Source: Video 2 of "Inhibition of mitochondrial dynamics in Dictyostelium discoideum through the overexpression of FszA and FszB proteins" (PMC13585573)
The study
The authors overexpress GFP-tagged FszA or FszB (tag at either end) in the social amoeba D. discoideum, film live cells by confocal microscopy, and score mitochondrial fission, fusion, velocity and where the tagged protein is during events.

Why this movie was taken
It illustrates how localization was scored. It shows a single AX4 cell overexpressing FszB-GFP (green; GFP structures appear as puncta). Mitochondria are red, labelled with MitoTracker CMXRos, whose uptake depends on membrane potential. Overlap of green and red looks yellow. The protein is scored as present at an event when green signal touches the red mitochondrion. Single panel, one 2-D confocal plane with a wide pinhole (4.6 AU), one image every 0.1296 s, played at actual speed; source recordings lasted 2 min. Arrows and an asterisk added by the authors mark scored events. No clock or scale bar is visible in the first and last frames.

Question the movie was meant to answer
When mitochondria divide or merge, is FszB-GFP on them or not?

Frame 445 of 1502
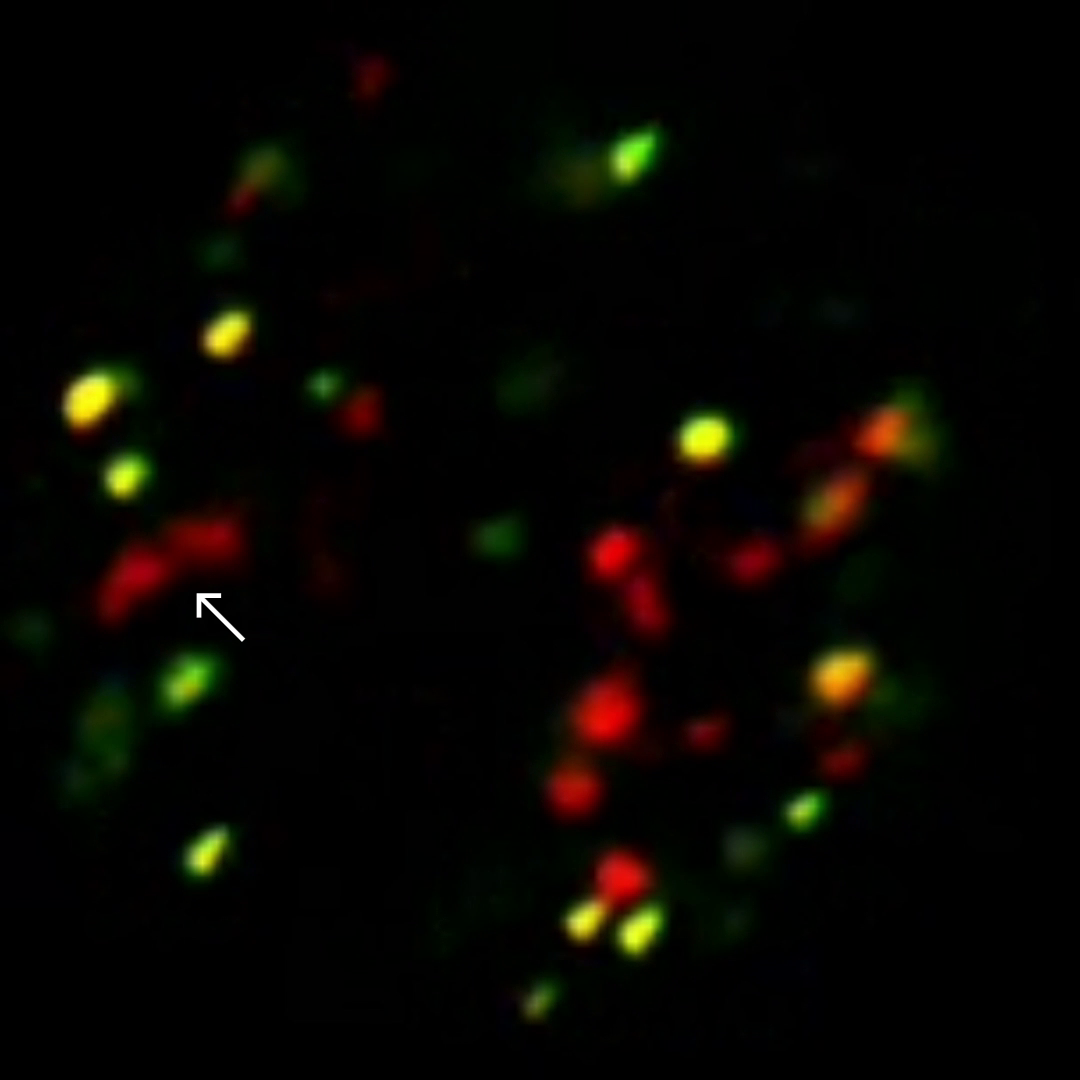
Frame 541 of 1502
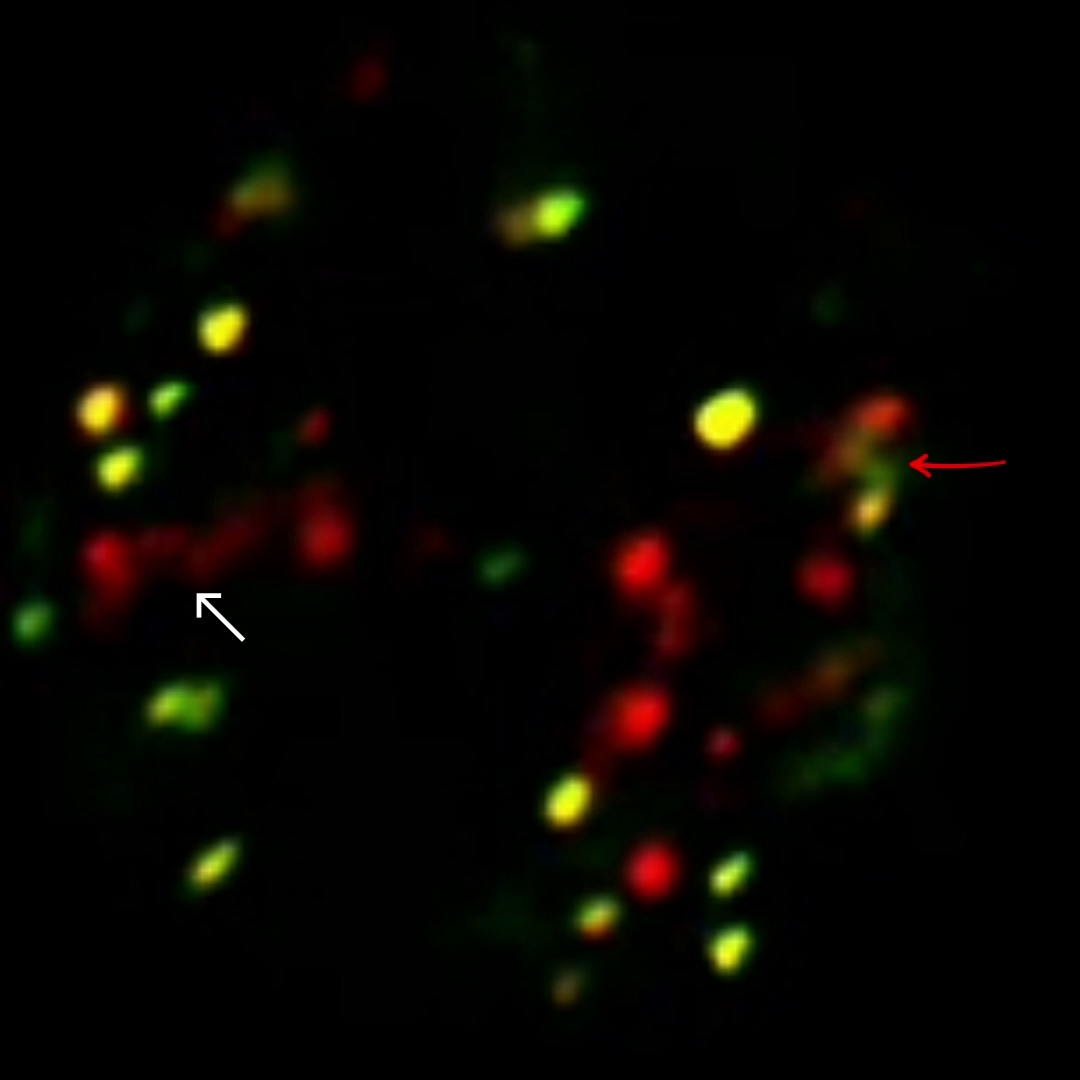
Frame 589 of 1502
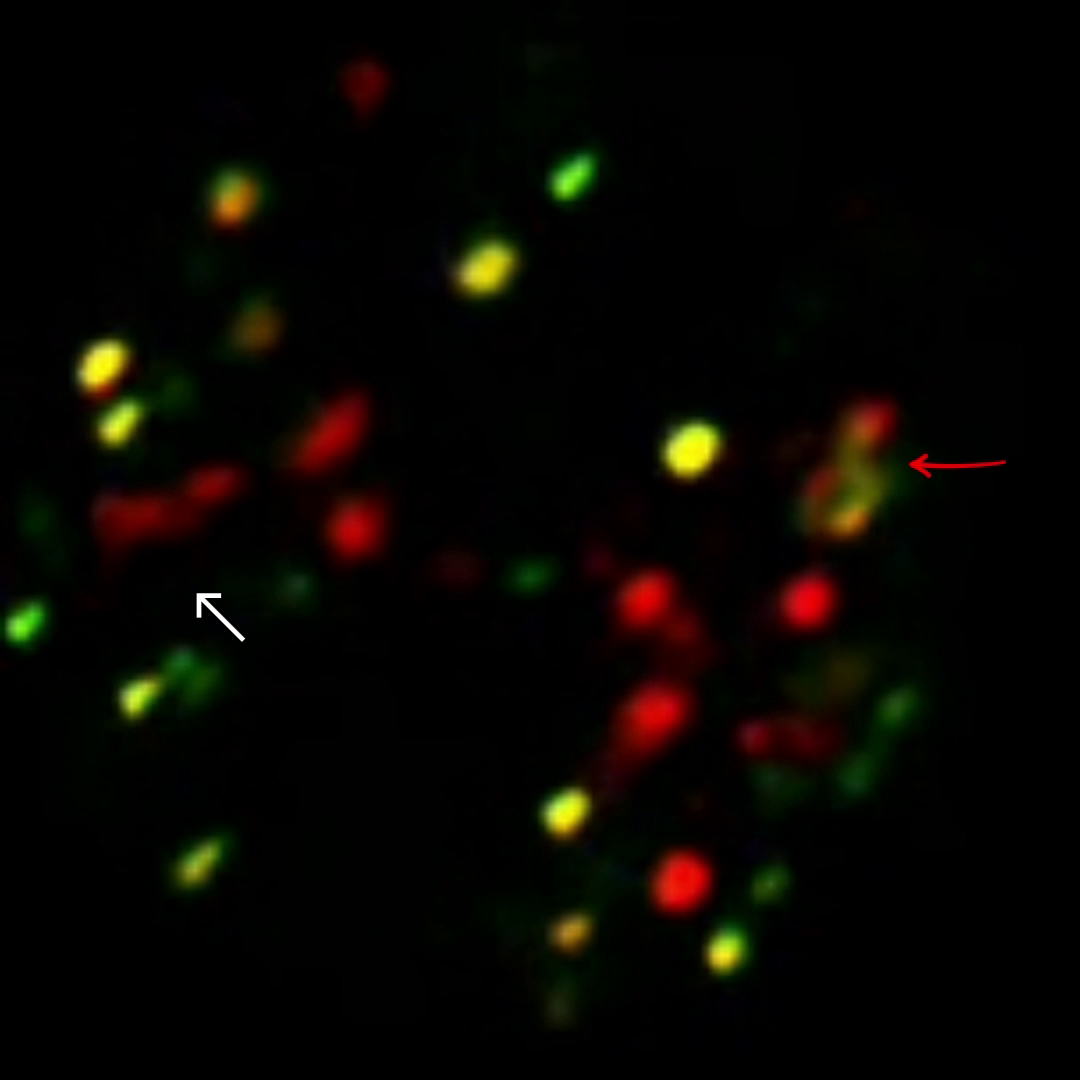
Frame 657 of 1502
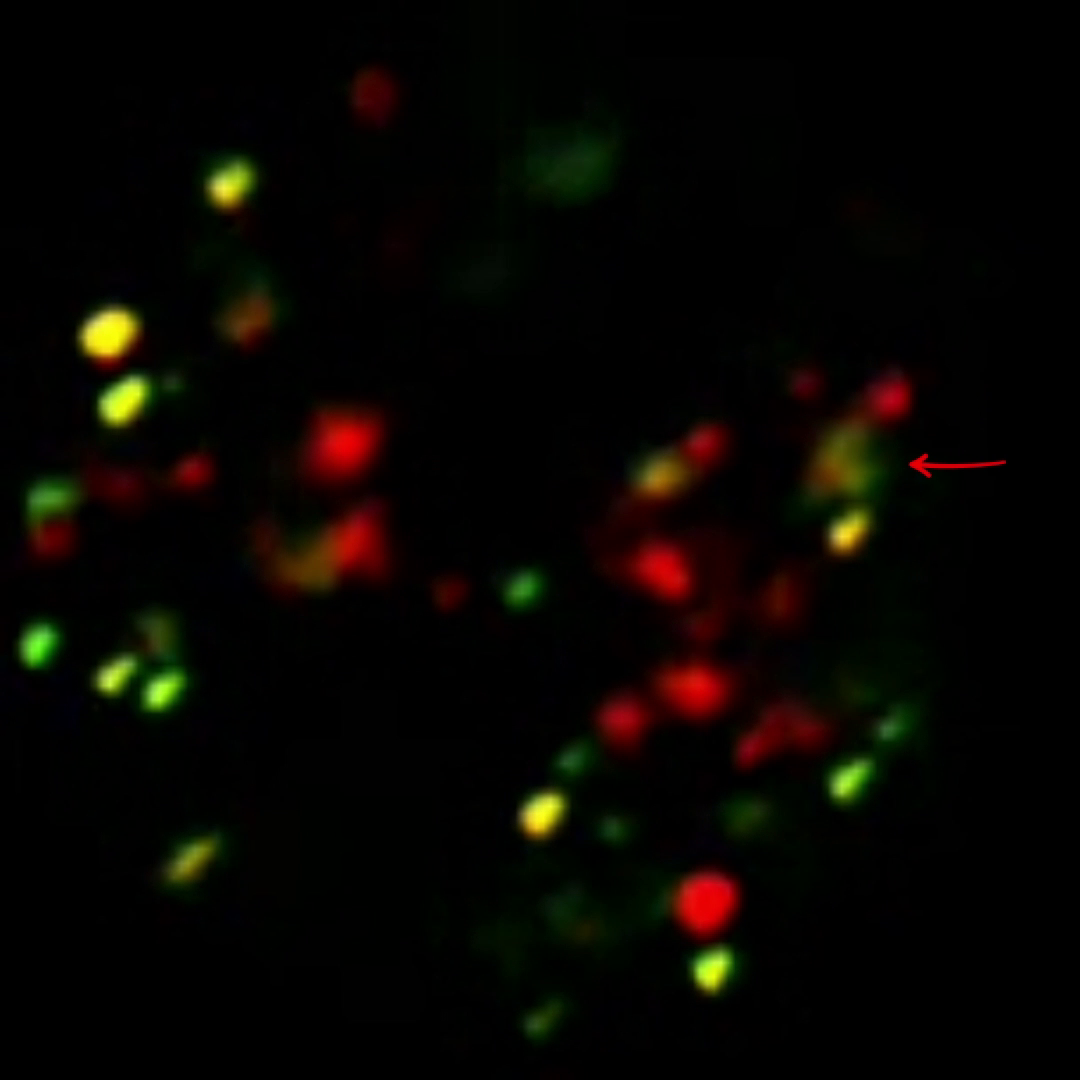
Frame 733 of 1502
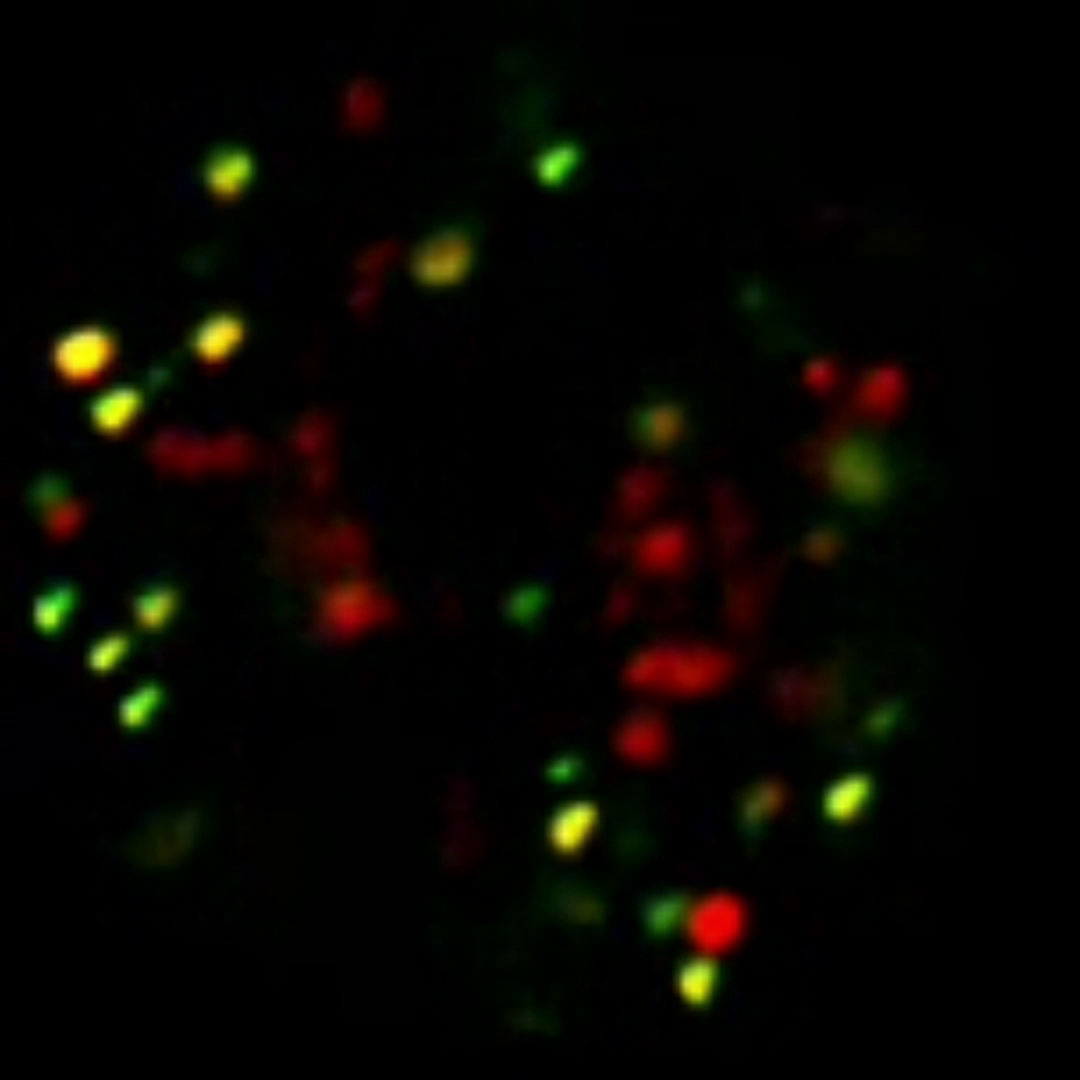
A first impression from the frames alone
The scored FszB-positive fission sheds a product with no detectable FszB. Seen: FszB-GFP lies in the joined assembly, but as it comes apart the MitoTracker-rich part moving outward shows almost no GFP. A broad body and a small compact body keep the FszB. Established: a bacterial-style FtsZ ring would sit at the division plane, where both daughters could inherit it. Inference: if this is a true fission, it partitions FszB unequally. Repeated unequal divisions could generate the separate FszB-rich and FszB-free populations seen here. It also means 'FszB present at fission' can describe one daughter rather than the constriction. Caveat: these may be different organelles that only overlapped, since the parts were still coming together about 3 s earlier.

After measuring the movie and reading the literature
Scored mitochondrial split may be two mitochondria passing
In the one marked event of one amoeba, a mitochondrion that seems to break off without the FszB protein was more likely a separate, FszB-free mitochondrion that overlapped an FszB-rich one and moved away, although a flat movie cannot prove it.

The movie illustrates how the authors decide whether FszB-GFP is on a mitochondrion when it divides. One red arrow marks a fission 'with FszB-GFP'. The first reader noticed that the departing part has almost no GFP and suggested unequal partition of FszB.

What would decide the matter cannot be tested here: no z-stack shows whether the bodies were continuous, and no matrix marker shows mixing. Everything below concerns 1 event in 1 cell.

The observation holds. The outgoing body's green-to-red ratio falls to 0.05 at frame 637 and stays low, at the level of mitochondria in Movie 1, which carry no GFP (median 0.034, n=265). The broad body left behind keeps a ratio near 1.

Followed backwards, the event looks less like a division. Up to about frame 421 the upper body is a bright FszB-rich sphere. A dim, GFP-free red body lies to its left at 379-385 and reaches its edge by about 400. At 427-445 a red body overlies the left half of the sphere while the GFP dims and spreads. The pair then looks like one orange organelle. From about 517 the red part emerges on the outer side, overlaps again around 610 and is clear by 637. The FszB-rich body has a ratio of 0.98-1.14 before the encounter and 1.0-1.1 after refocusing. The favoured reading is that two mitochondria overlapped in a thick optical section (4.6 AU pinhole).

Several measurements go against certainty. Total red in a wide box does not rise when the red body appears; it falls from about 600-660 to 410-500. The early red body is dim and brightens only at the sphere's edge, and the sphere's red was partly saturated, so it may already have been a composite. A second dim red spot makes identity ambiguous. Red excess is similar on entry and exit (168 and 163), but it dips between, other red bodies vary several-fold with focus and neighbours, and 31% of 258 FszB-free object-frames fall in the same range, so that match proves little. I therefore put overlap at 72%, transient fusion without exchange at 13% and true unequal fission at 12%.

The paper scores the event but does not measure daughters. The group's 2012 assay counted fission only when no out-of-focus mitochondrion had been visible beforehand; by my reading this event would probably fail. What remains is a caution about one showcased event, not an estimate of how often scoring fails.

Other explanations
Transient fusion then fission without FszB exchange (about 13%). For: bodies unresolved for about 3 s; fusion-then-fission pairs are known elsewhere (PMC3359327, abstract only). Against: no mixing seen in either channel, but MitoTracker CMXRos can be retained by binding, so this is weak evidence. One organelle with an FszB-free part that truly divides unequally, as proposed (about 12%). For: the authors scored fission; the product is GFP-free; total red does not rise at the supposed entry. Against: a GFP-free body was already beside the sphere before frame 400, and the two colours were already spatially separate at 430-442, about 7 s before the product is clear. Product holds FszB below detection or out of focus (about 3%). Against: G/R at the no-GFP level for 6 s while red stays strong. Channel misregistration or encoding artefact: against, other bodies stay in register and the product persists for over 150 frames; negligible.

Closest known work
Nearest opened: PMC3492061 (selected passages), the group's original Dictyostelium assay. Same: single-plane scoring and the worry that focus changes mimic events. Differs: it counted fission only if no out-of-focus mitochondrion had been visible beforehand, used a 1.36 AU pinhole, checked z-stacks, has no FszB, and concluded its events were genuine. PMC7016976 (opened, passages and results): FszB-GFP at 90% of fission and 100% of fusion events; partition between daughters not described in the passages read. PMC10703421 (opened, selected passages): yeast mitochondria divide next to matrix aggregates, a true unequal fission with another cargo. PMC3359327: abstract only. Left as new: only that 1 showcased FszB-positive fission is doubtful; no new biology.

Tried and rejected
Conservation of red excess as proof of overlap: downgraded after the control in a check. Total red rising on entry: tested, did not rise. Bleaching: mean green falls 6.6 to 3.9 over the film, but the retained body regains GFP, so it does not explain a GFP-free product. FszB reappearing on refocusing: not seen. Repeated frames: 114 of 500 sampled neighbours identical, a frame-rate effect. First peak listing printed no peaks, rerun. Heterogeneity of G/R within objects: uninformative (0.31 in intermediate, 0.43 in FszB-rich objects).

